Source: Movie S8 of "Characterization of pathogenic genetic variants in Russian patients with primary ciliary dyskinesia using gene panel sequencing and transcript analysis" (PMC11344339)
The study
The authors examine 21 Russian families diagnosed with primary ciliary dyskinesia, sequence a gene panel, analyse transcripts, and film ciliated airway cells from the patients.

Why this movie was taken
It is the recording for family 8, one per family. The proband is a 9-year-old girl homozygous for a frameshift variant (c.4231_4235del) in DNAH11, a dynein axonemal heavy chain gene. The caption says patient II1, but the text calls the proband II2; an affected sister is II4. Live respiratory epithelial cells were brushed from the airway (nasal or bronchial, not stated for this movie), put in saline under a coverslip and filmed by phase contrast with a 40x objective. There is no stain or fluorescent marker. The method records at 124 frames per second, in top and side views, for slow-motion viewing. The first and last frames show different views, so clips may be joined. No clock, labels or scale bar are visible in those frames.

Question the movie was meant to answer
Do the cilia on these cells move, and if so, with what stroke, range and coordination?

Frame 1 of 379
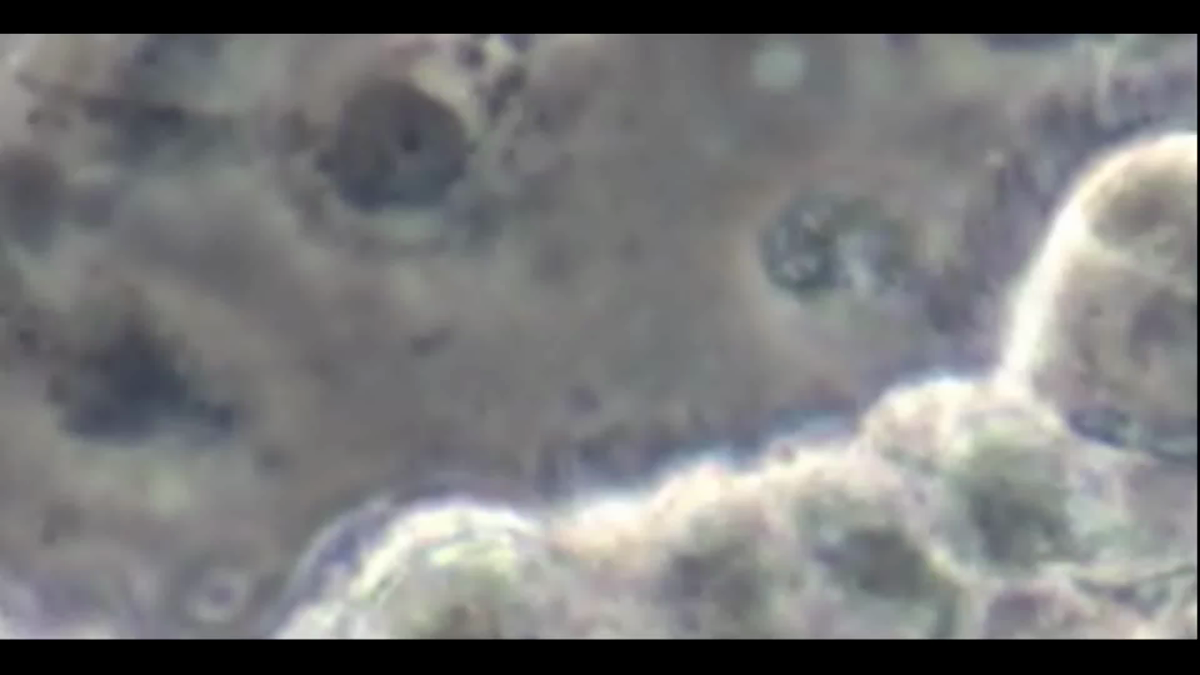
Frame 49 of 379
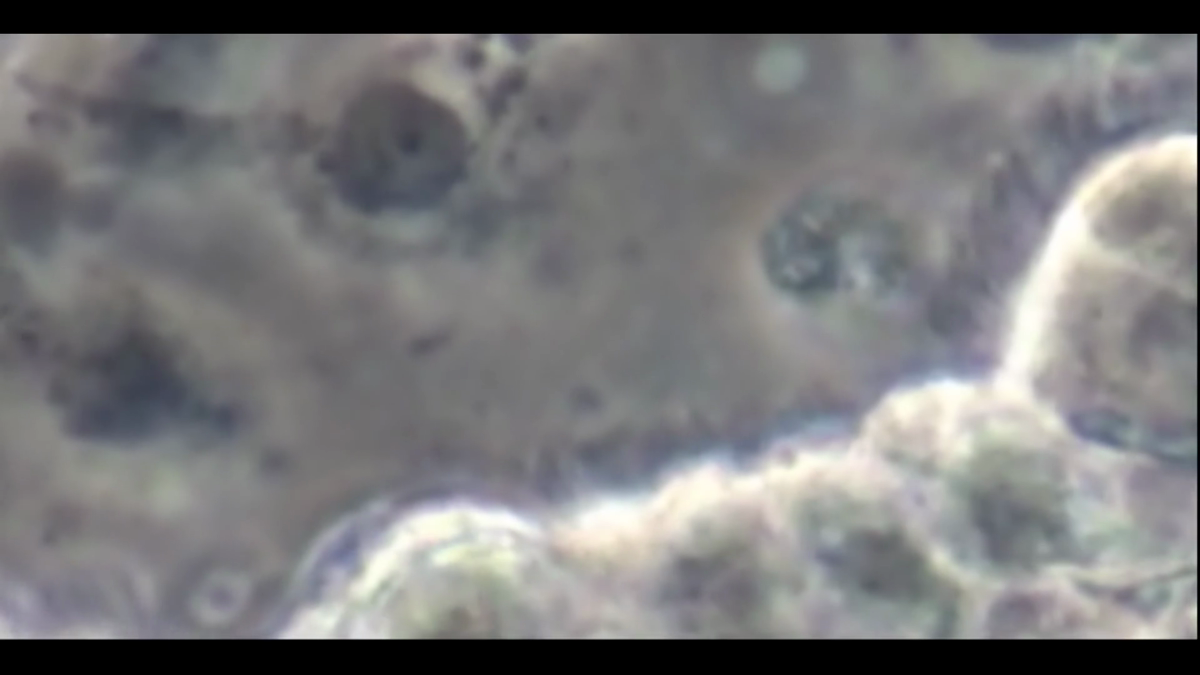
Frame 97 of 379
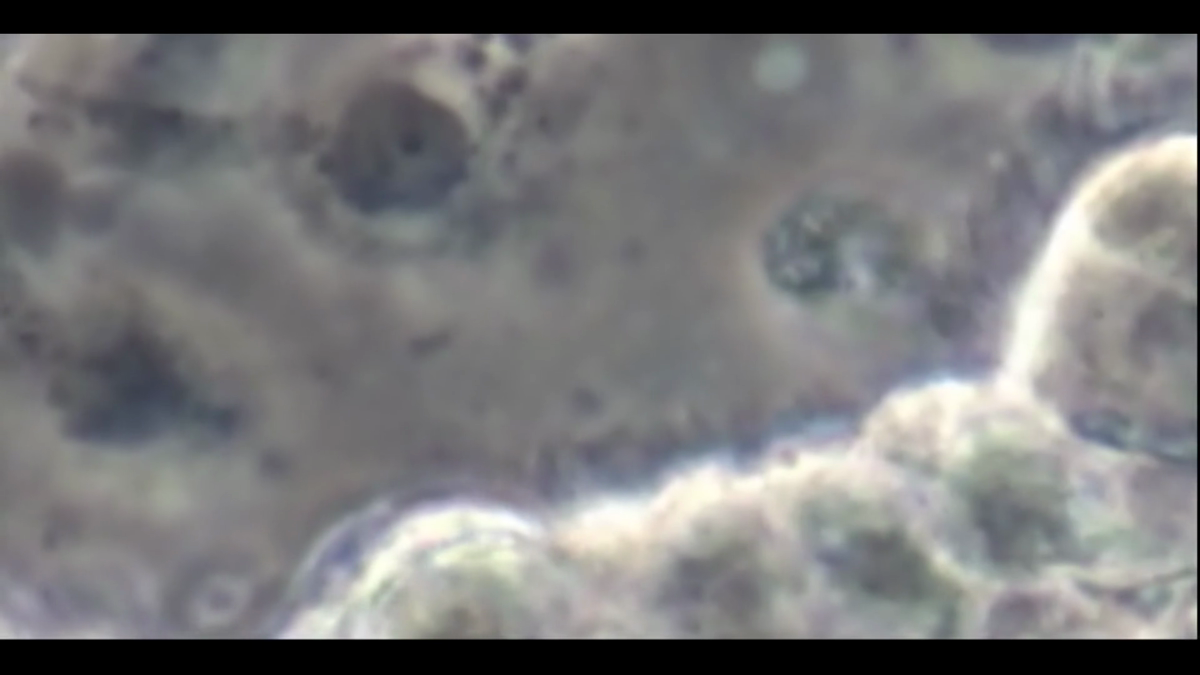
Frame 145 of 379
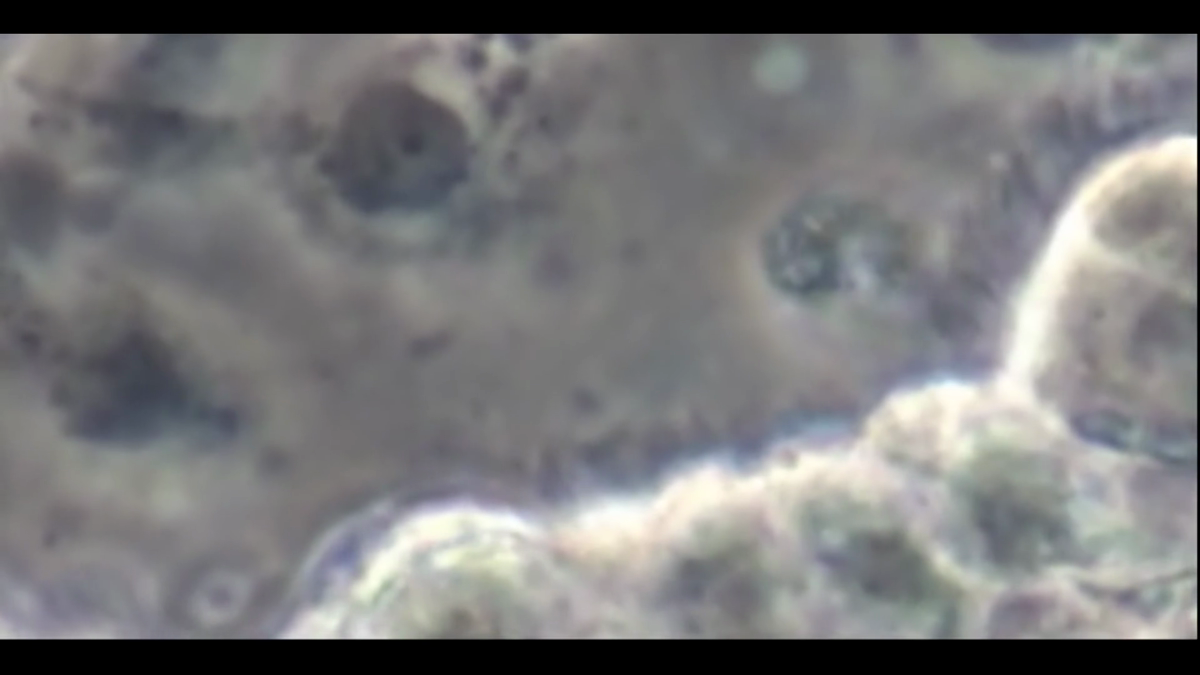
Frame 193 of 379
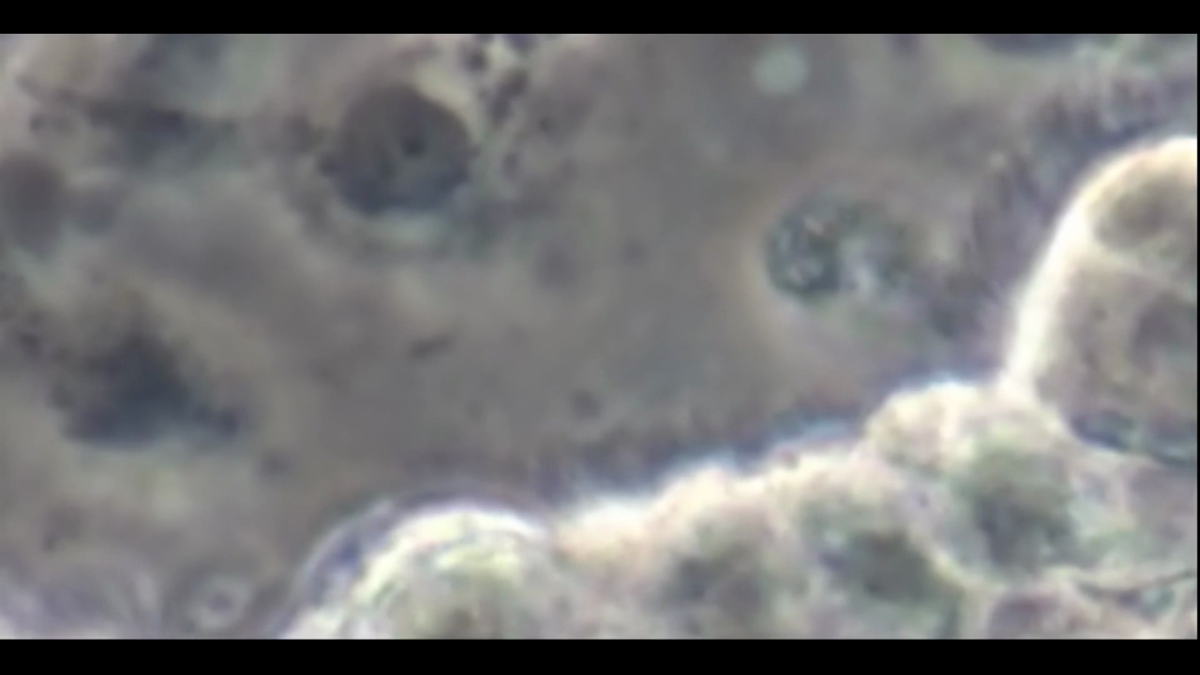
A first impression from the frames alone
One DNAH11 genotype, two motility states: a small quiver on the strip and vigorous beating on the clump. The frames show cilia on the end cell of the strip only leaning and bunching, and cilia along the middle of the strip almost still. Cilia on the clump extend, arch and fold in every cycle. All these cells should carry the same homozygous frameshift. DNAH11 loss therefore does not set one motility state here, and a second factor must act cell by cell (inference). Candidates are injury, ATP supply, cilium age, residual motor content or viewing angle. Other DNAH11 patients are reported to have mixed motility, so the contrast fits earlier work, but its cause is open.

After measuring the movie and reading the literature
Near-still and strongly beating cilia in one recording
One patient's file joins a clip of airway cells whose cilia barely move to a clip whose cilia beat widely and rhythmically, but this is one piece of tissue of each kind, the paper already describes paralysed and overactive cells in this disease group, and the file cannot show why the two differ.

What cannot be tested comes first. The proposed cause, a second factor acting cell by cell, needs known sample identity, viability and protein content for the filmed cells. None is available, and the comparison rests on one strip and one clump in one movie.

Airway cilia normally sweep together. In this file, labelled as a child homozygous for a DNAH11 frameshift, a strip of epithelium is followed after a hard splice at frame 230 by a rounded clump. The contrast between them is real. In 10 of 10 hand-placed tiles, clump cilia fluctuate by 3.0-7.8 grey levels; in 8 of 8 tiles along the strip's middle and left edge they fluctuate by 0.55-1.08, the level of cilia reported as immotile in a CFAP300 patient (0.92, 0.98). The strip's end cell has local hot spots two to three times the immotile level (95th percentile 3.48 and 2.78 against 1.28 and 1.44) and no stable rhythm. Flow speed, however, does not separate that cell from the immotile control, so its quiver is small. The clump repeats a regular stroke with visible bending, mostly at 0.12-0.15 cycles per frame, about 12.5-15.7 Hz on the right side given apparent dropped frames. There is no scale bar and zoom may differ, but flow differs roughly tenfold.

The cause is open. Strip cells bulge, and their cilia are short and poorly resolved along the middle, so injury, focus and angle may suffice. Sample identity is also loose: the caption names II1, the text II2 and II4, and the pedigree draws II1 as an unaffected sister of unknown genotype. That is probably a label convention, since every file says II1, but shared genotype is assumed.

Uneven motility is not special to this file: 2 of 2 other DNAH11 movies show moving patches beside quiet areas, more weakly, and 2 of 2 movies reported as immotile do not. The paper already names paralysis and hyperkinetic, chaotic, stiff movement in its DNAH11 patients, pooled and unmeasured, and its discussion adds nothing on this. The nearest opened study found static to hyperkinetic cilia among homozygous DNAH11 siblings; static plus twitching cilia are common in PCD brushings.

One detail fits badly with the paper's wording: the clump looks flexible and rhythmic and moves faster than the other DNAH11 cilia measured. It is one clump, and without confirmed identity it carries little weight.

Verdict: real, small in number, ordinary for this disease, largely stated in the source, cause untested.

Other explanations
(1) Strip damaged, dying or mechanically held while the clump shows the patient's true pattern: about 25%. For: bulging rounded cells with bright halos and debris. Against: the end cell still has local motion hot spots, so it is not wholly dead. No viability test exists. (2) Clips from different people or samples: about 10%. For: hard splice; caption says II1, text and table say II2 and II4, pedigree draws II1 as an unaffected sister of genotype '?/?'; one movie is cited for both affected sisters; clump motion exceeds the other DNAH11 movies. Against: the file list says 'proband ... II1' for every file, probably a label convention. Cannot be tested here. (3) View, focus or zoom alone: about 5%. For: mid-strip cilia are short and poorly resolved, zoom unmatched. Against: end-cell cilia are seen side-on and still move little; a zoom difference sufficient to create a roughly tenfold flow gap would be obvious in cell size. (4) Drift, dropped frames or compression: rejected as the cause; registered drift SD at most 0.5 half-resolution px and backgrounds stay at 0.38-0.54.

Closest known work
Nearest opened: PMC7690114, homozygous DNAH11 c.2341G>A siblings from almost static to rapid hyperkinetic cilia. Same: one DNAH11 genotype, both motility extremes. Differs: between siblings, missense variant; here between two tissue pieces labelled as one patient, frameshift variant. What is left as new: one clip pair (n = 1 strip, n = 1 clump) for a different variant, without a tested cause. PMC11344339 (source, opened): same patient, both classes in words. PMC3934921 (opened): PCD samples with static plus twitching cilia, and damage from sampling; not specific to DNAH11. PMC10527713 (opened): introduction calls DNAH11 cilia hyperkinetic and vibratile. PMC10154638 (opened): hyperkinetic pattern with decreased amplitude. Lucas et al. on static cilia in DNAH11 seen only as a reference, not opened.

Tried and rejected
Stage drift, missing frames and compression as the cause of the contrast. Optical flow as proof of the end-cell quiver: failed, immotile cilia score the same. Gradient-normalised SD: rejected, empty background scores highest. The 0.153 cycles/frame mid-strip peak as slow beating: rejected, shared with cell interior. Spatial spectra to compare clip zoom: inconclusive. First full-resolution spectral map ran out of memory. Searches for cell-by-cell DNAH11 contrast gave nothing closer than PMC7690114.

